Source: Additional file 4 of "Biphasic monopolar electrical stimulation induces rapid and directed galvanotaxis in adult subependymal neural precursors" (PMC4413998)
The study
The authors culture neural precursor cells (NPCs) from the subependymal zone of adult CD1 mouse brains as neurospheres, plate them in Matrigel-coated chambers, and test how charge-balanced biphasic electrical stimulation affects the migration of undifferentiated and differentiated cells.

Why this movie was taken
It is the biphasic monopolar (BPMP) condition for undifferentiated NPCs; companion movies show biphasic bipolar and no stimulation. Neurospheres were plated for 17 to 20 hours with EGF, bFGF and heparin to keep cells undifferentiated, then imaged during stimulation. Each pulse has a 3 mA, 500 µs cathodal phase balanced by an opposite 0.75 mA, 2,000 µs phase, at 400 Hz. Single greyscale transmitted-light view, no fluorescent marker. Printed labels give the pulse settings, a plus sign at lower left and a minus sign at lower right (apparently anode and cathode sides). Green dotted vertical lines are overlaid and not explained. One image per minute; 1 s of video = 15 min real time. No clock or scale bar.

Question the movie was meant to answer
Do undifferentiated NPCs move during BPMP stimulation, and if so how fast and in what direction, if any?

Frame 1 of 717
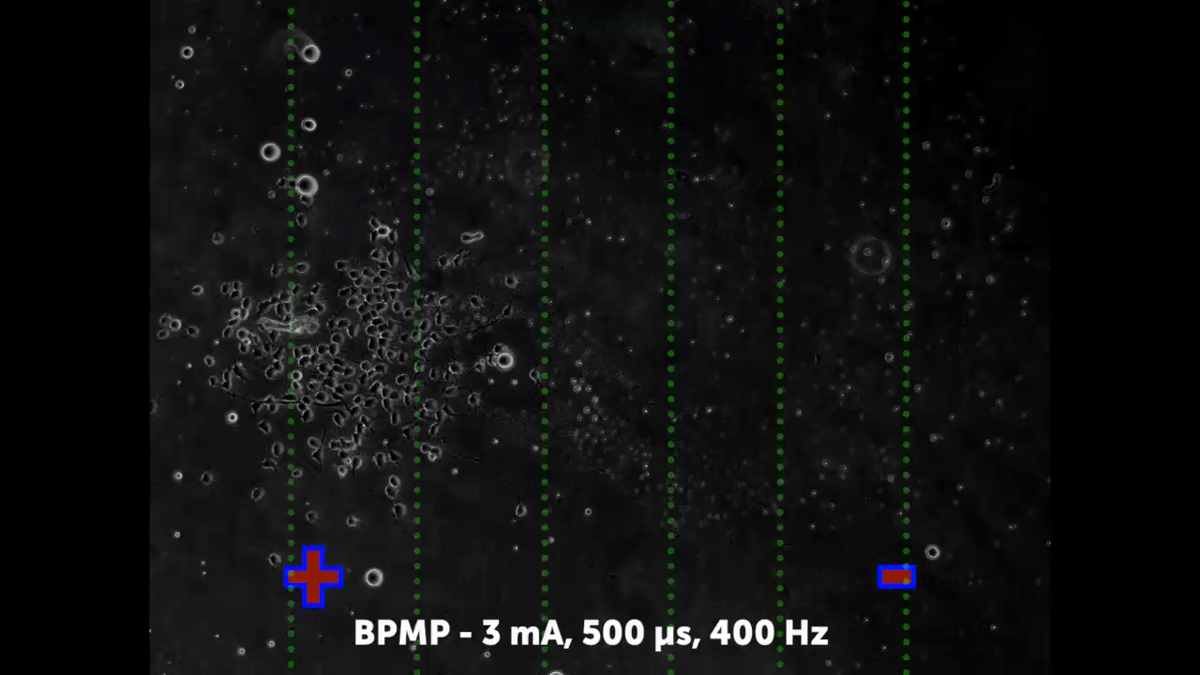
Adult neural stem and progenitor cells from the subependymal zone have settled out of a neurosphere onto Matrigel, whose laminin gives their integrins something to pull on. EGF and heparin-supported bFGF should keep them undifferentiated and dividing. Crawling requires actin-driven protrusion at a front and contraction at the rear; without a cue, cells usually spread outward from the sphere. In steady DC fields, undifferentiated NPCs are known to migrate toward the cathode, probably through polarised membrane receptors and downstream PI3K signalling. Here the two phases carry equal charge (1.5 µC each) and fill the whole 2.5 ms cycle, so the experiment asks whether a strong brief phase opposed by a weak long one can still direct movement without net charge transfer.

The sphere has already flattened into a loose colony near the anode side, with adherent cells packed at its core and scattered singly around its edge. Most cells are compact with short or no processes, consistent with an undifferentiated state, though shape alone cannot prove it; a few thin, long processes extend from the colony. Bright round bodies are probably loosely attached, dying or dividing cells. The cathode side holds few obvious spread cells, leaving room for migration. The colony shows no clear cathodal bias yet, and one frame cannot reveal motion.

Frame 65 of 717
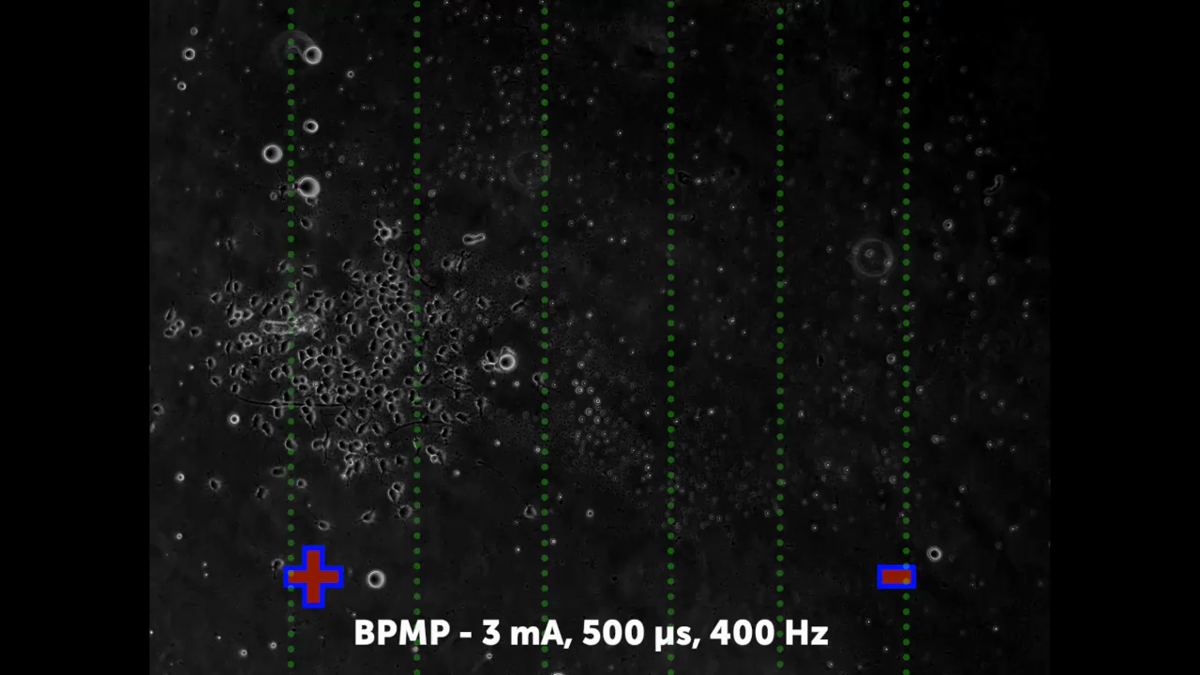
The progenitors are crawling actively, but over this interval (about half an hour, since each one-minute image probably fills two video frames) the colony as a whole has barely shifted. Cells in the packed core rearrange and change shape, while several isolated cells below the colony and at its cathode-facing edge have moved by up to roughly one cell diameter. The lean toward the cathode is already there: about four in five of the cells that can be followed end up nearer the cathode, typically by only a third of a body length, while cells on the anode side gain almost nothing. The large round bodies keep their spacing apart from a tiny shared image shift, so fluid flow is an unlikely cause, and the cells are probably moving by their own traction on the Matrigel. Thin processes are also being remodelled: one on the cathode-facing side fades, probably by retraction, while others appear lower in the colony.

This could be the start of a directed response, with receptors and actin fronts slowly becoming polarised, but with the anode side hardly moving, outward spreading could still supply part of it. The large round bodies never flatten or split, so they are unlikely to be dividing cells.

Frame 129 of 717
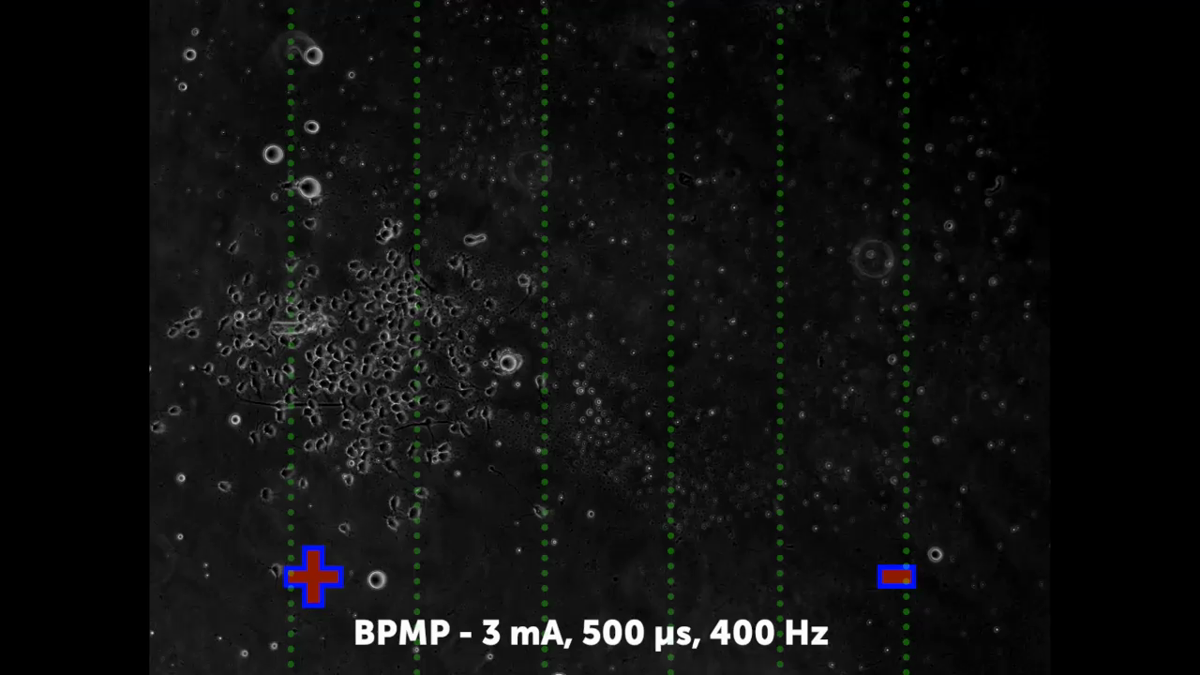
The progenitors now show a modest but repeated cathodal bias, clearest where cells have open Matrigel. Over roughly another half hour, most isolated cells below the colony moved toward the cathode, typically by about half to one body length and in two cases by more, up to nearly two, while the large round bodies held still. Several followed this heading although an outward path from the colony would have taken them elsewhere, and cells on the anode side now drift inward too, so simple outward spreading is a weaker explanation than before. This fits cells that still protrude in many directions but more often stabilise an actin front facing the cathode; the receptor and PI3K steps remain inferred.

The packed core mainly rearranges, and cells at its cathode-facing edge gain only about a third of a body length, much as cells elsewhere do. Two cells with long, thin processes, one stretched along the colony's lower part and one branched, have stayed nearly in place. They may be more differentiated or more firmly anchored, which this unlabelled view cannot settle. An isolated cell beyond the lower cathodal edge shows a long thin process pointing back toward the colony, probably left behind as its body moved on.

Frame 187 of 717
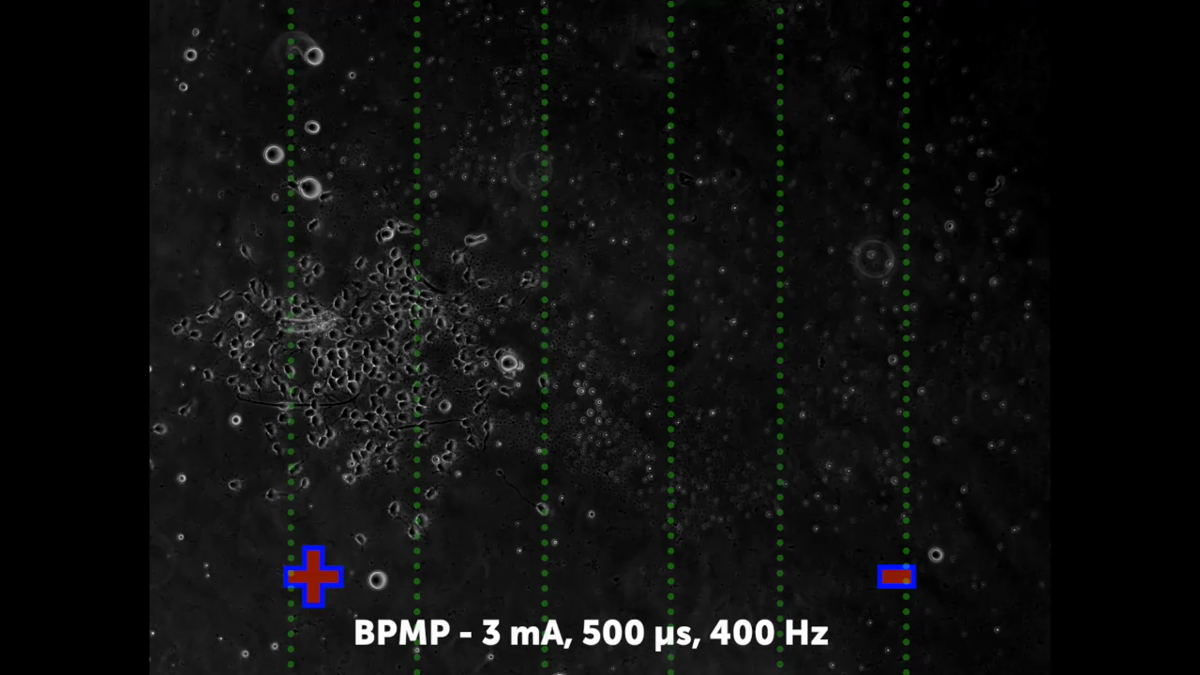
The progenitors keep drifting toward the cathode, slowly: over roughly another half hour, most trackable single cells below the colony and along its anode-side fringe advance by up to about one body length, while others barely move. Some also slip away from the colony, so outward spreading still contributes. Cells on the anode-side fringe that head back toward the colony are the stronger evidence for a directional cue, because spreading alone would carry them away. Cells at the cathode-facing edge gain about a third of a body length, too little to move the edge visibly.

The long-processed cell in the lower colony is not simply anchored, as I suggested: its cathodal end lengthens while the opposite end holds, probably through new adhesion and microtubule-supported extension. The branched cell loses a side branch, and a thin process now spans the gap beside the lower cathodal edge.

Beside that edge, one cell rounds up about midway and stays round. With EGF and bFGF present it may be entering mitosis, but detachment or death would look similar, and no division is visible yet.

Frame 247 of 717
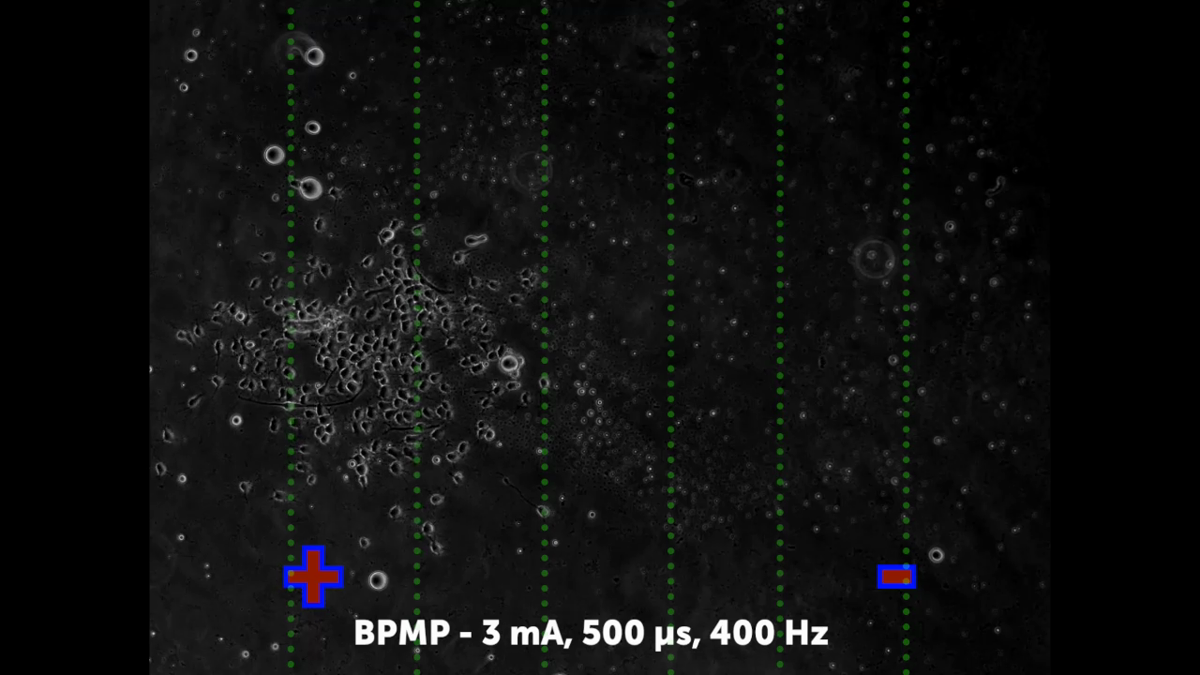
The progenitors keep their slow cathodal migration, and the bias now shows in the colony's own margin. Cells along its lower anode-side border shift inward, thinning that border, while most isolated cells below and on the anode side advance by up to about one body length; a few barely move or head downward. Another cell enters view from beyond the anode-side fringe. Inward movement is poorly explained by spreading alone and fits fronts repeatedly stabilised toward the cathode. Cells at the cathode-facing edge cover about as much ground, a little under half a body length in this half hour, so nothing here shows that neighbours hold them back.

The thin horizontal process near the lower cathodal edge shortens from its cathodal end, probably as adhesions release and its cytoskeleton retracts. Process growth is therefore reversible and not uniformly cathodal.

The rounded cell divides. About 25 minutes after it first rounded it cleaves into two small lobes, which flatten side by side as daughters next to a neighbour, so these precursors are still cycling under stimulation.

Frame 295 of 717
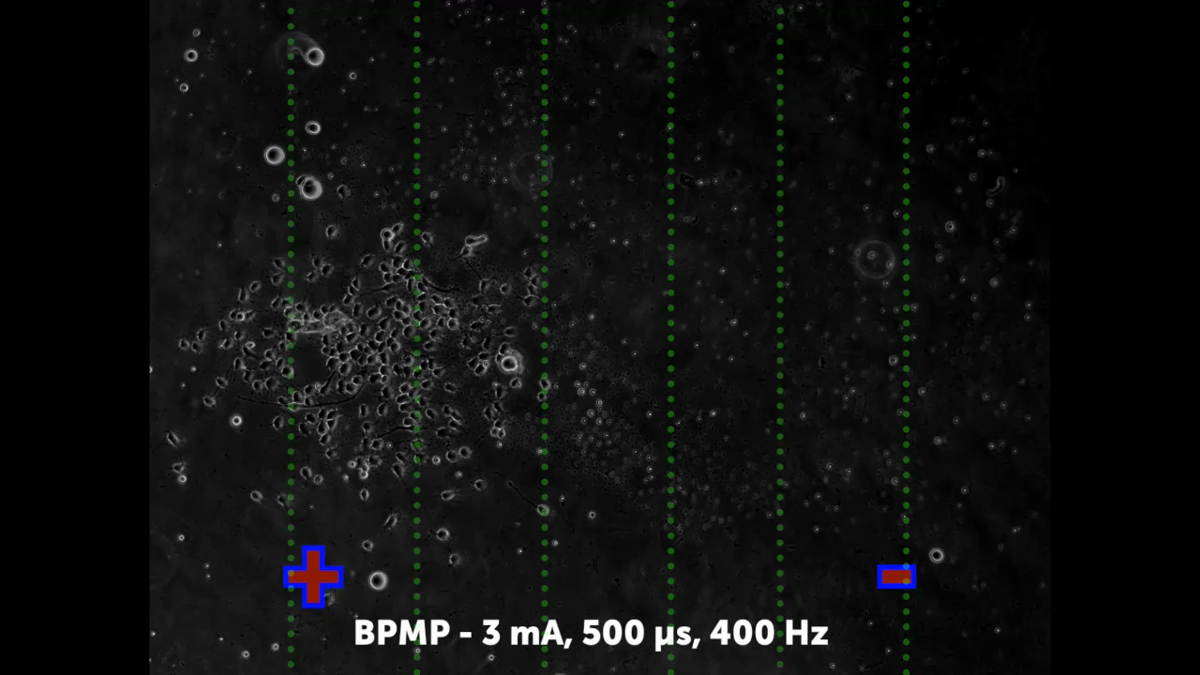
The progenitors continue their slow cathodal migration, and the same heading now appears on several sides of the colony. Along its upper anode-side margin, single cells move toward the cathode and partly inward, while the fringe cells below them advance by up to about a body length. One cell far out on the anode side crawls up beside a small round body that has not moved, so the cell is making its own progress over the Matrigel. The lowest isolated cells move toward the cathode but also away from the colony, so the cue biases their heading without fixing it; one neighbour barely gains ground.

The core loosens beside the bright, dense patch, where a cell-free gap grows by roughly 40 per cent, probably because cells there are moving out. The cathode-facing edge does not advance as a continuous front, but its cells gain about half a body length, at least as much as those on the anode side.

The long process in the lower colony largely holds its position. At the upper cathodal border a thin process now links two cells: one pressed against an elongated bright body that does not move, the other advancing toward the cathode. It is probably a strand drawn out as they separate.

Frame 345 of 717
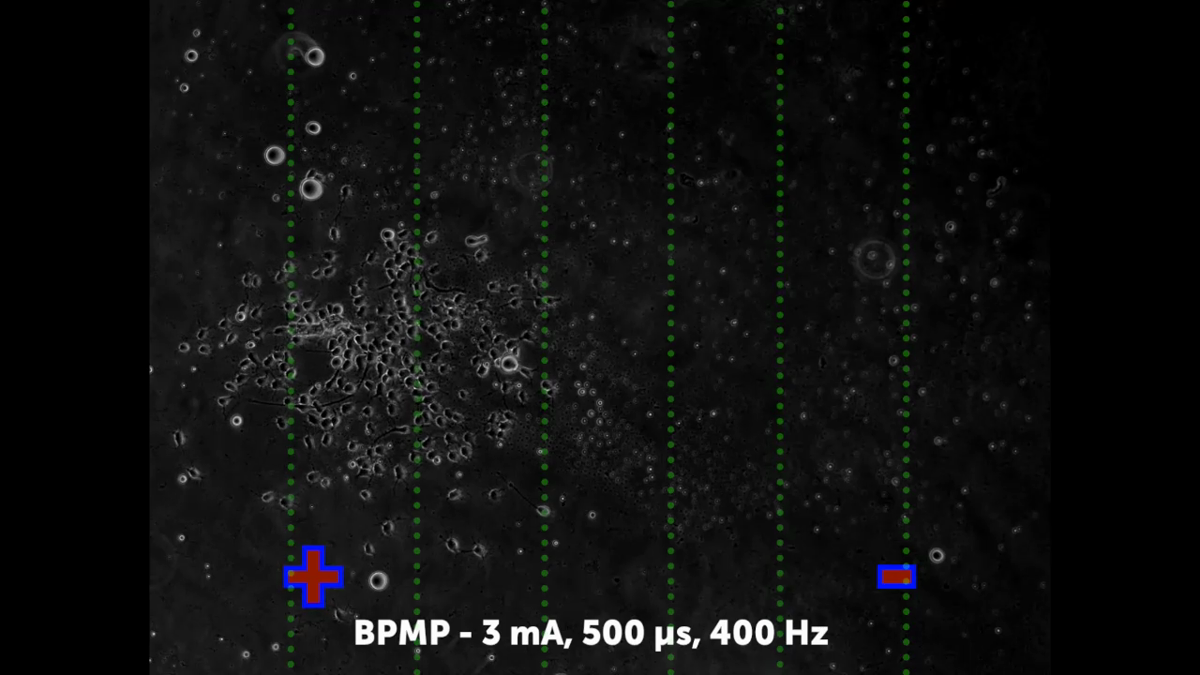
The progenitors continue to migrate toward the cathode, and the response still differs from cell to cell. Over about 25 minutes, one of the two lowest neighbouring cells gains nearly two body lengths and the other less than one, so the first, which started only slightly ahead of its partner, is now clearly in front. A third cell close by drifts downward and slightly toward the anode. A shared flow would carry all three alike, so this spread fits self-driven crawling in which each cell turns the cue into a stable actin front with different success. The far anode-side cell has passed the small round body it had reached, and several fringe cells keep moving inward.

At the cathode-facing edge, cells typically gain about half a body length, and a few at its upper part edge onto open Matrigel, one with a fine process. They move singly rather than as a sheet. The gap beside the dense patch keeps its size as its bordering cells rearrange.

The long process in the lower colony shortens a little from its anodal end, perhaps by tail retraction.

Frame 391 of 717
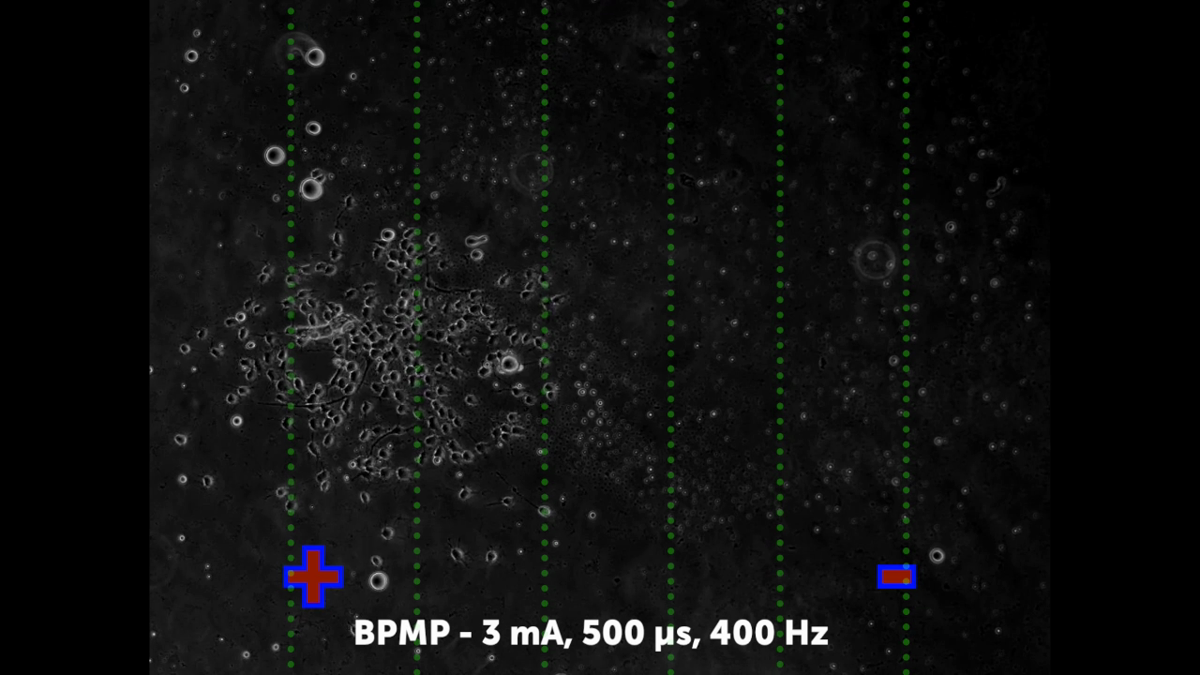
The progenitors keep up their slow, uneven cathodal drift, while part of the lower colony spreads at an angle to it. Of the two lowest neighbours, the leader gains almost another body length and the follower much less, so unequal responses have now persisted for most of an hour. An isolated anode-side cell below the colony also moves toward the cathode, yet another close by barely shifts. Cells from the lower anode-side margin move mostly downward onto open Matrigel, which suggests that spreading or random crawling can still outweigh the cue.

The gap beside the dense patch stays open and looks rounder, as bordering cells rearrange without filling it. The long process beneath it now appears to arc up along its cathodal side, while its anodal end withdraws slightly. That fits growth at one end with retraction at the other, although a neighbouring cell's process could overlap. The cathode-facing edge advances by about half a body length as separate cells, so the cue still produces no collective front. Near its upper part, a cell below the elongated immobile body pulls in its edges and becomes smoothly round, possibly entering mitosis.

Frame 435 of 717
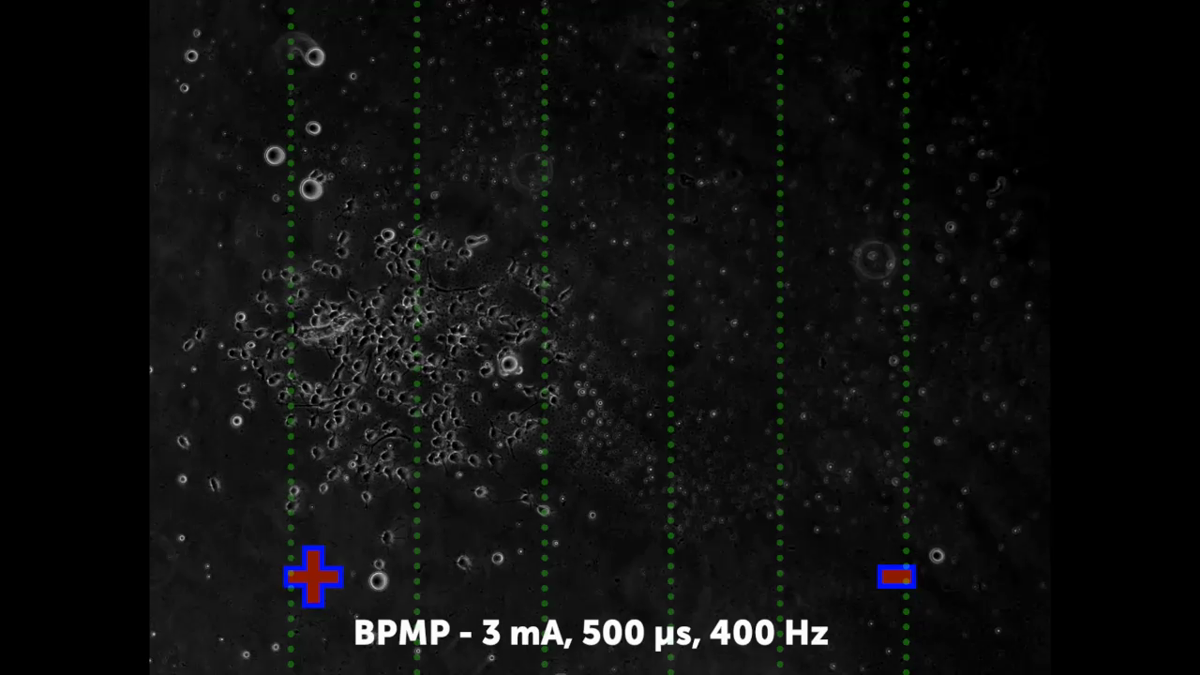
The progenitors continue their slow cathodal drift while some stop to divide. Over about 22 minutes, two isolated cells below the colony advance by more than one body length. The leader of the lowest pair advances about half a length, then loses its processes and becomes a smooth bright sphere; its follower, still spread, gains about as little. The leader's pause therefore looks like mitotic rounding, in which cells dismantle most of their adhesions, rather than a front that failed, though no cleft is visible in it yet. Some anode-side fringe cells still edge inward.

The round cell near the upper cathodal border, below the elongated immobile body, pinches into two lobes about a quarter of the way through this interval and stays paired, a likely division. Other cells along this border push roughly half a body length onto open Matrigel, though no continuous front forms.

The gap beside the dense patch narrows only slightly. Beneath it, the long process loses its clear arc and shows a fainter, straighter segment. Retraction is likely, but overlapping cells could hide part of it.

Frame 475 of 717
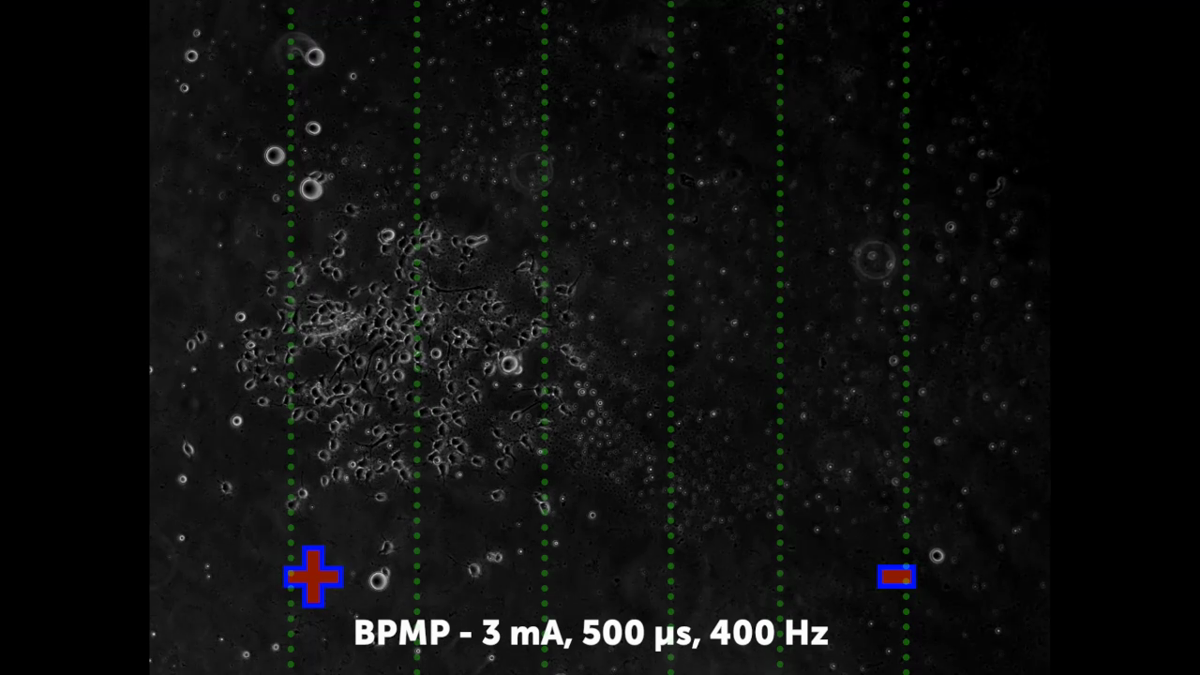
The progenitors are dividing as they migrate. The former leader of the lowest pair stays round and nearly in place for most of this interval, then cleaves into two lobes at its end, about 25 minutes after it first rounded. That sequence is mitosis with cytokinesis, and a lone cell on open Matrigel leaves no neighbour to confuse it. EGF and bFGF would support such cycling.

Its former follower moves toward the cathode and downward, narrowing the distance while trailing a long process behind it on the anode side. Other isolated cells below the colony gain about one to one and a half body lengths toward the cathode, while one moves mainly downward, so the cue remains a bias. A small cell meets the large round body below the colony and settles against it. Anode-side fringe cells still shift inward. The cathode-facing edge gains up to roughly a body length at several places, though as separate cells.

